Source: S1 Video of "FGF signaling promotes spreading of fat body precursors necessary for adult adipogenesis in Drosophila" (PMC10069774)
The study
The authors investigate how the adult adipose tissue (fat body) of Drosophila forms during metamorphosis, using live imaging of pupae, lineage tracing and genetic manipulation.

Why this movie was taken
It is part of the basic description of the cells the authors study as adult fat body precursors, in pupae without any knock-down. The genotype is OK6-GAL4 > UAS-GFP; GFP (white) marks cells in which the OK6 driver is active. The driver is also known to be active in motoneurons. A living male pupa, taken out of its case, is seen from the ventral side, with the legs gently moved forward out of the way. Thorax is at the top, abdomen below; labelled blue lines outline thorax, wings and abdomen. In the last frame, a right panel headed "Cell trajectories" shows tracks; their colour code is not explained. Opening title text overlies the image. Frames are maximum projections of about 61 confocal sections, taken every 4 min. The clock gives hours after puparium formation (APF), 15:00 to 25:00. Scale bar 100 µm.

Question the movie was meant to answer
Where are the GFP-positive cells in the ventral abdomen during this period, and do their positions and number change over time?

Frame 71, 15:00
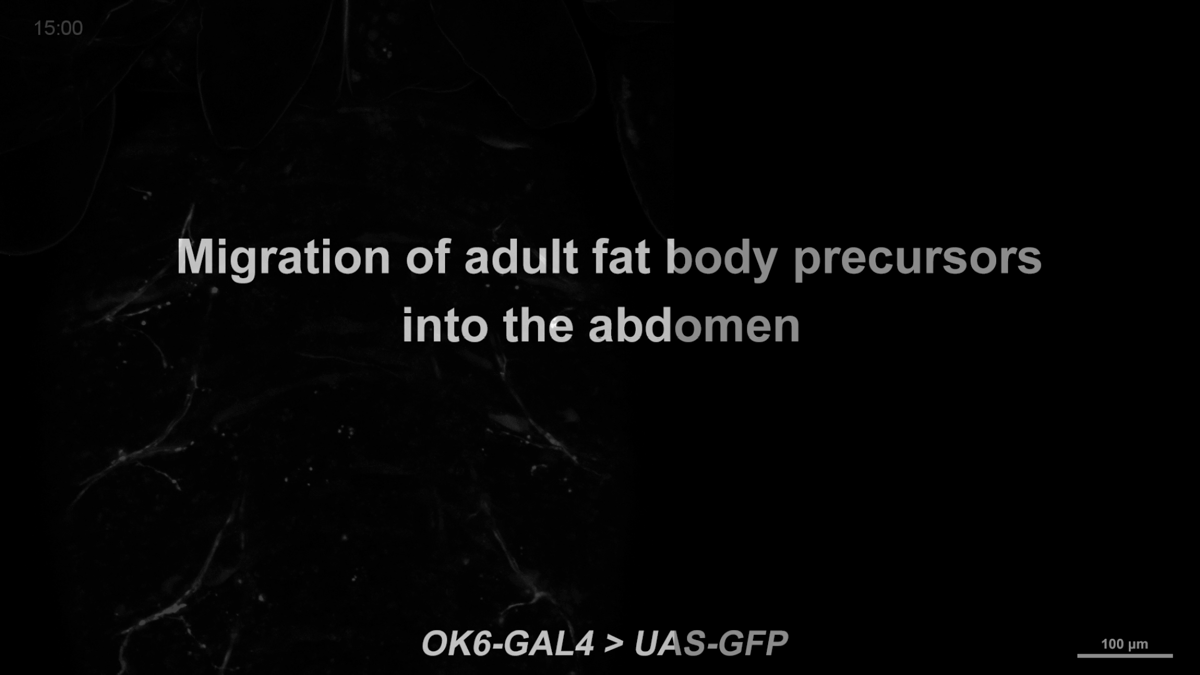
The ventral abdomen of this pupa is being rebuilt while the adult fat body, the fly's main store of lipid and glycogen, has yet to form. From other work, the larval fat body separates into large free-floating cells in early metamorphosis, which fuel the pupa and mostly die in the young adult, so the adult needs a new tissue. The candidate founders here are cells with OK6 active. Driver activity alone does not identify them, because motoneurons also express OK6. The movie tests whether such cells already lie in the abdomen and multiply there, or arrive from elsewhere; rising numbers alone could not separate arrival from division or from newly switched-on GFP.

At 15 h APF, the clearest GFP lies in long, branched processes repeated on both sides of successive abdominal segments, as expected for motor nerves reaching the body wall. Small GFP-positive spots lie along the branches and near the midline; they could be axon swellings or debris, blood cells that have engulfed GFP, or a few precursors. Fainter, broader patches beside the nerves are probably remaining muscle or other tissue. No obvious population of precursors fills the ventral abdomen yet, though the dimmed opening image and title could hide weakly labelled cells, and one frame cannot show movement.

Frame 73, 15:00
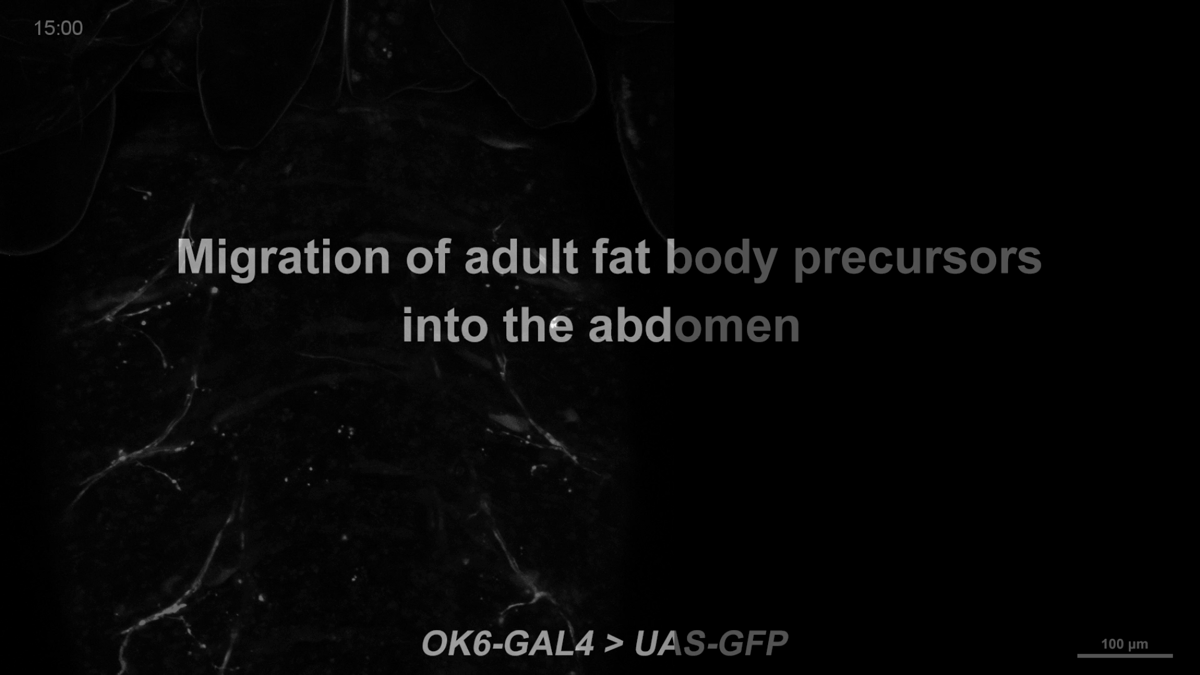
No developmental time has passed: the clock still reads 15:00, and every nerve branch and GFP-positive spot keeps its place. The rise in GFP is the opening image fading in, so it does not report driver activation or cell arrival.

The clearer view strengthens the earlier reading that the ventral abdomen holds mainly paired, segmentally repeated motor nerves and scattered small spots, with no obvious sheet or stream of precursors, although the title still covers part of the anterior abdomen. Faint rounded GFP-positive bodies can now be made out in the thorax, near the midline and among the appendages. They could be precursors still outside the abdomen, but blood cells, larval fat cells with weak signal or autofluorescence, or other thoracic tissue would look similar. Only directed movement from there into the abdomen in later frames would favour an outside origin.

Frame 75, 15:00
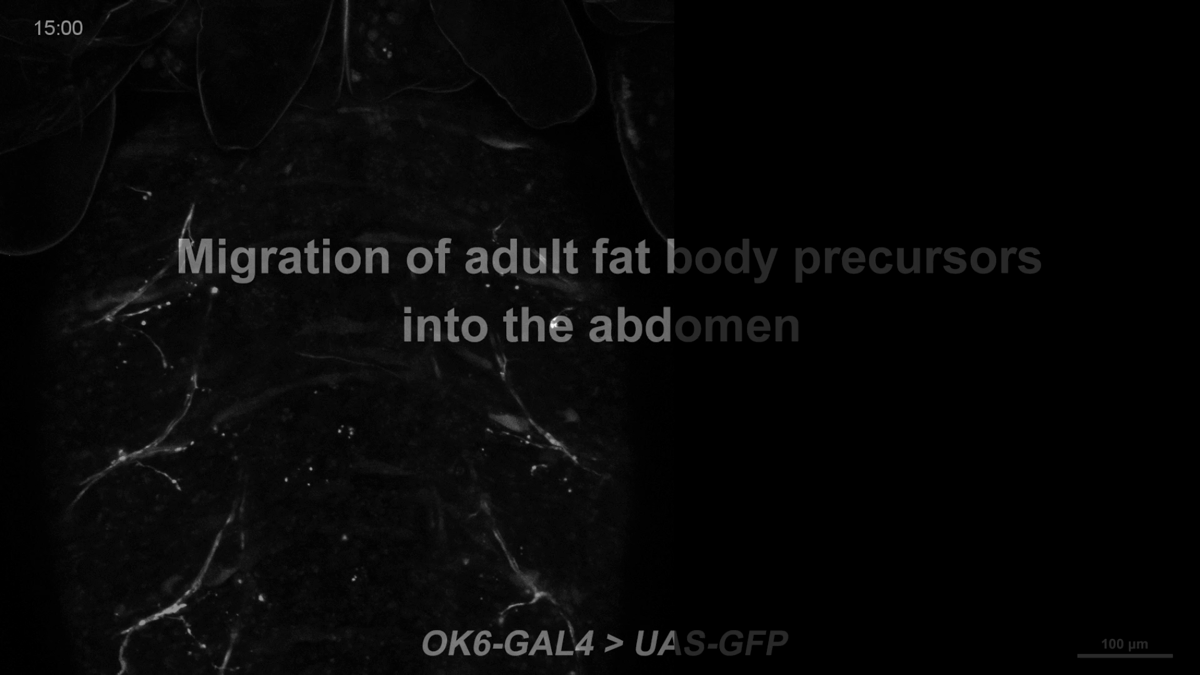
The pupa is still at 15:00, so no biology has advanced: every nerve branch, spot and faint patch holds its place, and the stronger GFP is again only the opening image fading in.

The clearer view refines the starting state. Between the paired nerves, faint bands cross the ventral abdomen, and a spindle-shaped patch lies against one nerve. Their elongated form fits muscle better than rounded migratory cells; they are probably larval muscles that persist for a time in the pupa, though their weak signal could be autofluorescence rather than OK6 activity. The central ventral abdomen otherwise holds only small scattered spots, most looking too small to be whole precursor cells. Rounded bodies in the thorax are slightly easier to see, but their identity remains open. The title asserts migration into the abdomen, yet no cell has been seen to move, so this is the baseline against which arrival must be judged.

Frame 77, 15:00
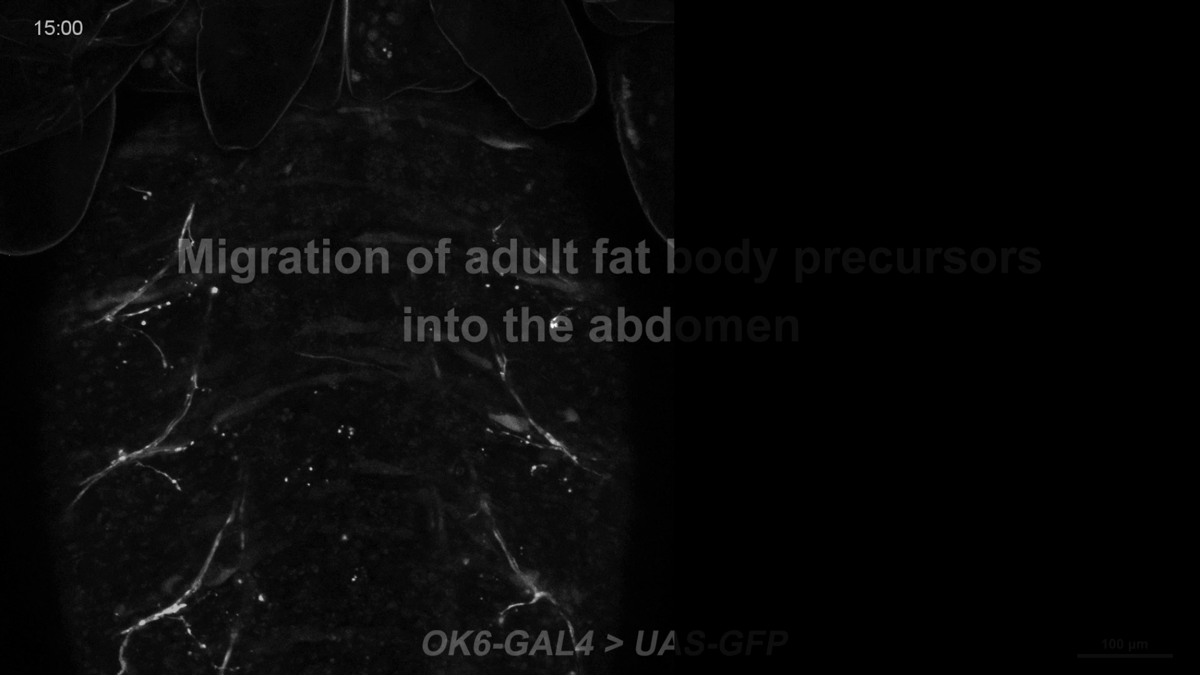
The pupa has not advanced: the clock stays at 15:00 and every nerve, spot and patch keeps its place, so the system shows no movement, division or new driver activity.

As the title fades, the anterior ventral abdomen, just behind the thorax, can be judged better. It holds only faint transverse bands, a few elongated patches and isolated spots, with no cluster or stream of GFP-positive cells. Cells entering from the thorax along the ventral side would have to cross this region, so none appear to be arriving in number yet, though unlabelled or deeper cells would be missed.

Several finer nerve branches look beaded, with spots in line beside them. In other work, the endings on one larval abdominal muscle are already disorganised by 6–8 h APF, the axon shortening and swelling by retraction rather than degeneration, with phagocytic blood cells involved (PMC3390346). The branches at 15 h are therefore probably what remains after the synapses have gone, and some spots are probably swellings or shed pieces of retracting axons. A still image cannot show retraction, and blood cells remain possible.

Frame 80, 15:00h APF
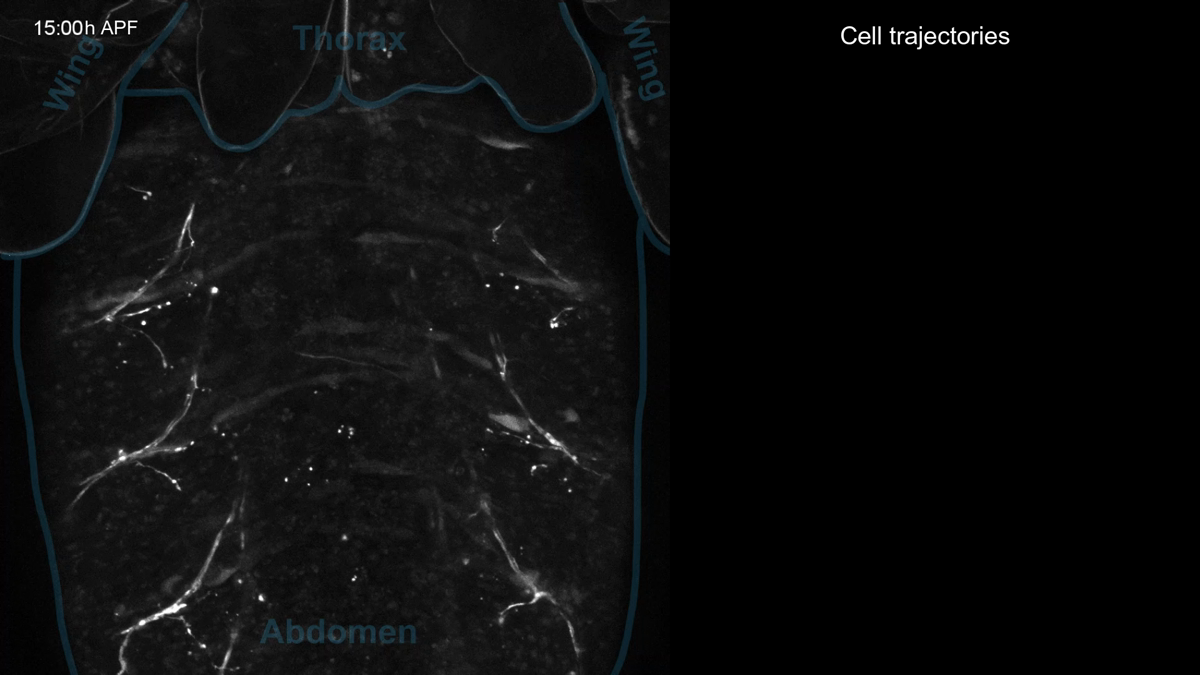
The pupa is still at 15:00 h APF, and its nerves, muscle-like bands and small GFP-positive spots have not moved, so no migration, division or new driver activity has occurred.

With the title gone, the whole exposed ventral abdomen confirms the baseline: segmental motor nerves, faint curved bands that are probably persisting larval muscle, and scattered spots, but no obvious population of precursors. One faint, small, irregular body lies in the anterior abdomen to one side of the midline, away from any nerve and already well behind the thoracic border. It could be a single early precursor, a blood cell or debris; only its behaviour can tell. A slender, tapered GFP-positive patch just behind the thorax has a shape that suits muscle better than an incoming cell.

The rounded bodies near the thoracic midline lie on the thoracic side of the drawn border. That border partly follows the legs and wings, which may cover the true thorax–abdomen junction, so cells beneath them could go unseen. If most precursors come from the thorax, they should emerge at this edge and spread backward; if they arise locally, they should appear within the abdomen without such a path.

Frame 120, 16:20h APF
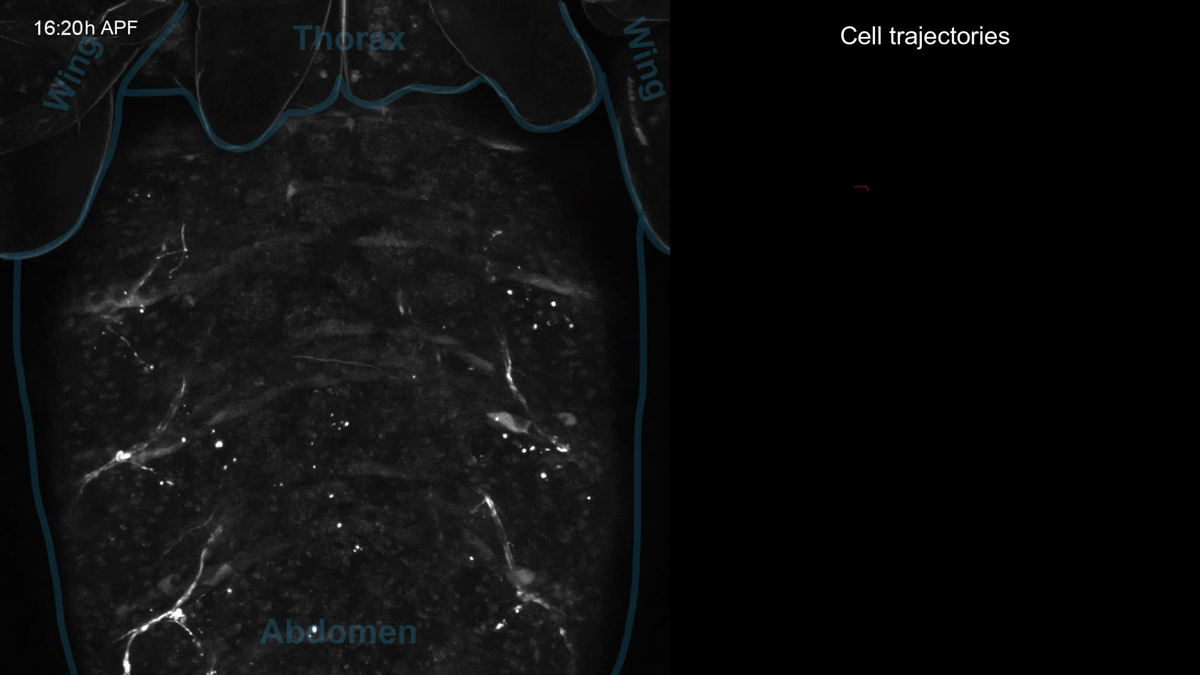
The abdominal motor nerves are still being withdrawn, well after their endings leave the larval muscle in other work (PMC3390346). Over these 80 minutes the segmental branches thin and shorten, and the most anterior ones, along with several side branches, become rows of separate GFP-positive spots. This strengthens the earlier reading that many spots are axon pieces, though phagocytic blood cells carrying them could look the same. The transverse bands and the tapered patch behind the thorax stay put, as persisting muscle would.

The faint irregular body in the anterior abdomen now behaves as a cell and is the first candidate precursor: it brightens steadily from about 15:08, changes shape, and shifts slightly toward the midline without a clear backward course. The first track, starting at 15:52, appears to match it. Because it was already inside the abdomen at 15:00, its own origin cannot be read from this movie, and its brightening shows that GFP can build up in place.

From about 16:04, faint shape-changing bodies also hug the thoracic border near the midline, where incoming cells would be expected. They first become visible right at the drawn line, so a crossing is not seen, and driver activation there remains possible.

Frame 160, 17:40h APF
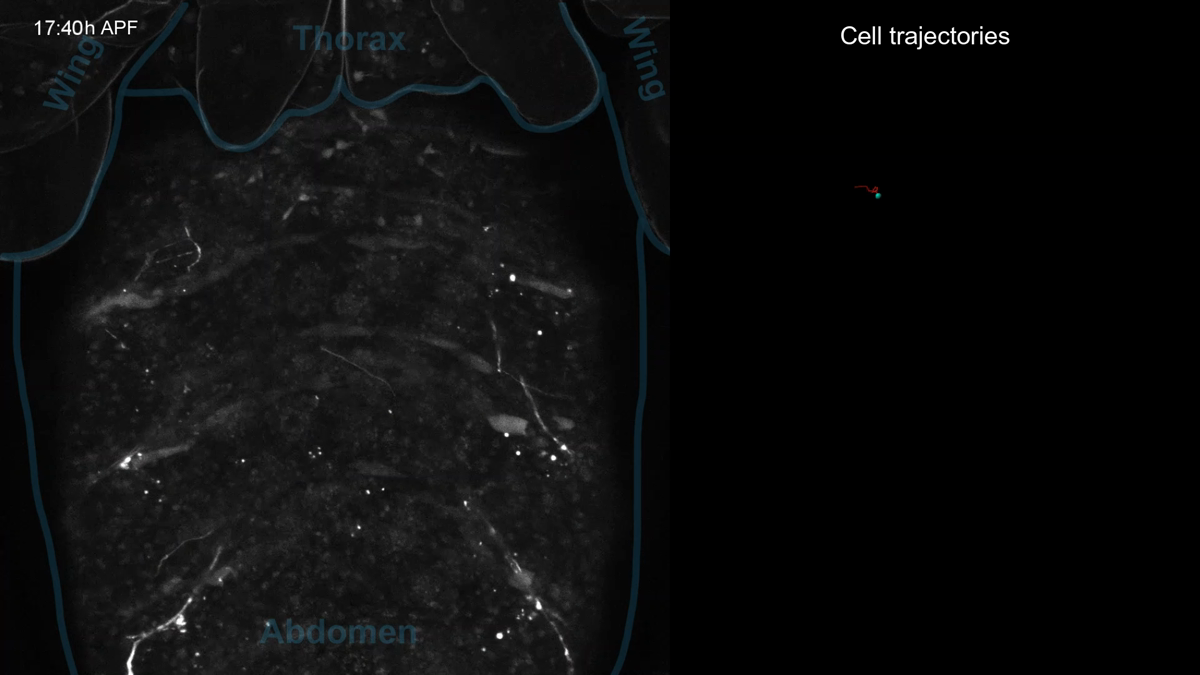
GFP-positive cells are now accumulating in the most anterior ventral abdomen, and the first of them divides. The tracked cell becomes bright and round at 16:28–16:44, lengthens at 16:48 and is two-lobed by 16:52. The two daughters stay in contact, respread, and by 17:30–17:40 pull apart into two elongated cells joined only by a thin strand. This is mitotic rounding followed by division in a cell that is already migrating, so proliferation starts with the earliest cells, before any population exists.

Several small, angular or elongated cells now lie just behind the thoracic border and around the midline, where at 16:20 there were only a few faint bodies, while the middle and posterior abdomen show no comparable group. Near the midline, elongated cells lie flat against the border at 17:08–17:32 and stretch backward from it by 17:40. This front-to-back bias fits entry from the thorax, but no cell is seen crossing the border, and local driver activation remains possible.

The motor nerve branches keep thinning. Near the midline, some bright spots stay clustered while rearranging, which favours debris carried inside phagocytic blood cells over loose axon fragments. The spindle-shaped patch beside one nerve has become blunter, as a detaching or degenerating larval muscle probably would.

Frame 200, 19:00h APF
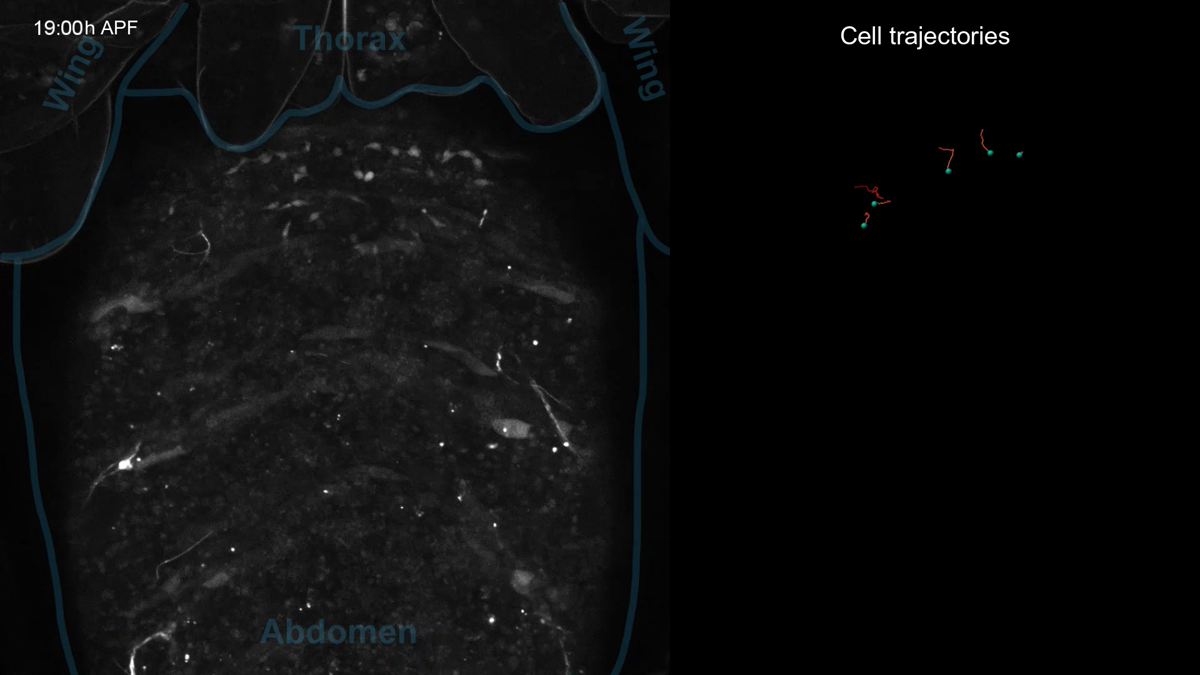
The GFP-positive cells are building up into a population at the front of the ventral abdomen. By 19:00 they form a loose transverse band just behind the thorax, with a second, sparser group slightly farther back, while the middle and posterior abdomen still lack comparable cells. Two of the tracked cells near the midline first wander or run sideways, then turn backward; others barely move or go sideways, so the spread is exploratory with a modest backward bias. The cells switch between rounded, spindle and branched forms within minutes, as motile cells that extend and retract protrusions would. This strengthens entry from the thorax, though a crossing is still unseen and brightening in place could add cells.

Division contributes too: a cell that is bright and round at 18:20–18:28 is a close pair in the same place at 18:32, and the two then elongate and separate. Not every pair is a division. The touching pair near the midline at 19:00 formed when two neighbours, linked by a thin process at 18:36, drew together by about 18:44; one of them has since become bright and round and may be entering mitosis.

Motor nerves keep disappearing, notably posteriorly, while the muscle-like bands persist.

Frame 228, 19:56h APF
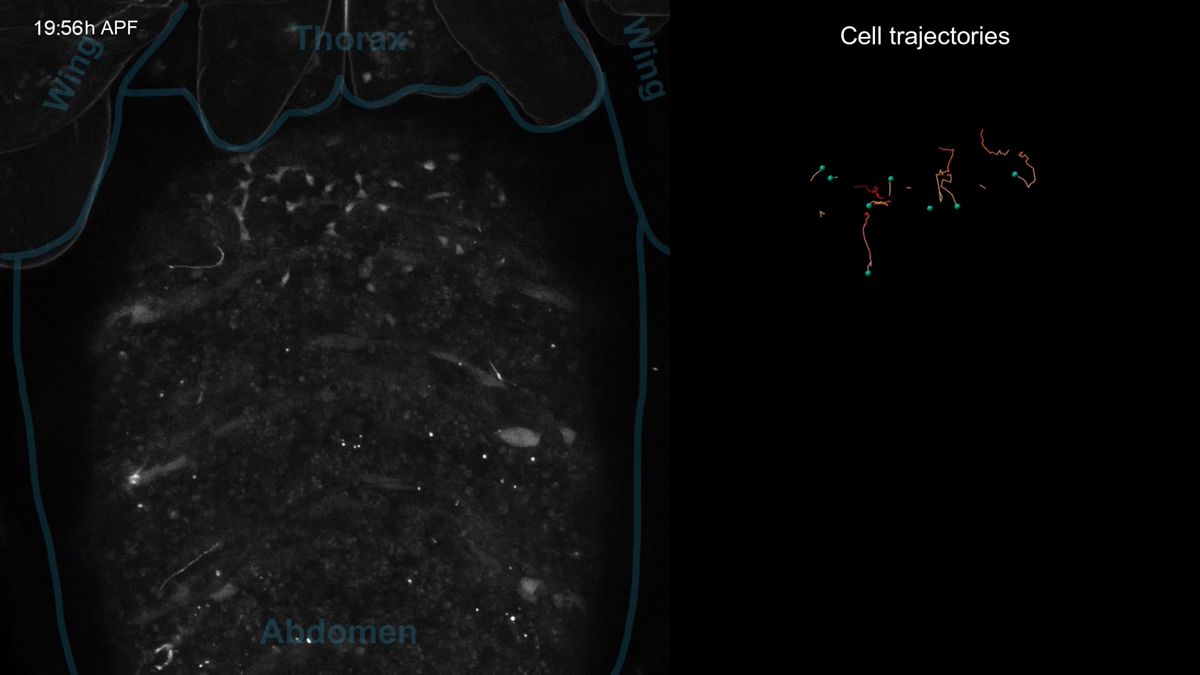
The GFP-positive population is expanding and spreading backward. The narrow band of 19:00 is now a deeper network of cells behind the thorax, with sparse cells ahead of it and still none recognizable in the posterior abdomen. The leading tracked cell, one product of the first division, keeps a spindle shape and runs backward at about 1 µm/min, while others loop, turn sideways or reverse, so direction is a bias rather than a uniform stream. Branched cells touch and separate repeatedly. On one side, a chain reaches back from the thoracic border by 19:56, which fits entry there, although no crossing is seen. At the opposite end of the band, a cell peels away from about 19:40 and moves out along the flank.

Divisions continue in step with migration. In the touching pair of 19:00, the rounded cell splits at 19:04, leaving three cells in contact, and its track forks. Another cell, round for about 16 minutes from 19:12, is a close pair at 19:32. Rounding, splitting and respreading therefore let the cells multiply as they migrate.

A prominent lateral motor branch fades at about 19:16 and is lost by 19:28, while the muscle-like bands mostly persist.

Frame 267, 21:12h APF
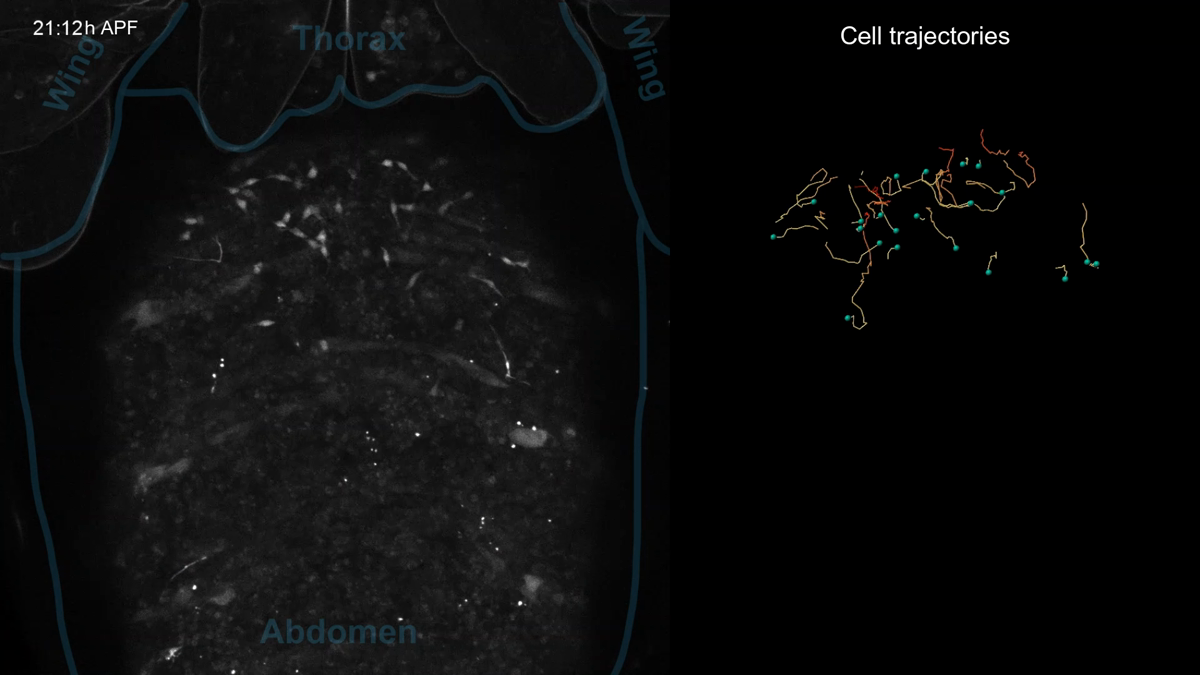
The GFP-positive cells are widening their territory across the anterior ventral abdomen, now reaching farther toward both flanks, while the posterior half still lacks a comparable population. Migration remains exploratory: the leading cell runs backward until about 20:44–20:52, some 105 µm in just under two hours since 19:00, then stalls and turns sideways, and other tracks loop or run laterally. Neighbours repeatedly touch, gather into a branched cluster beside the midline and rearrange, so contacts are temporary.

The clearest division so far occurs on one flank. A cell tracked backward from about 20:08 becomes bright and compact by 20:32 and is two-lobed at 20:44; its two products respread end to end, joined by a thin strand at 21:12, and the track ends in two. This cell can be followed back to the lateral end of the anterior band, so it reached the flank by migrating from the front, not by entering or switching on GFP there. Another cell on the opposite flank is round at 20:48 and a pair by 20:56, and one near the front edge is a pair by 20:40. Mitotic rounding and respreading therefore add cells throughout the dispersing population.

Small bright spots keep regrouping, and some sit on the spindle-shaped patch, whose size holds steady, as blood cells inspecting or clearing dying muscle might.

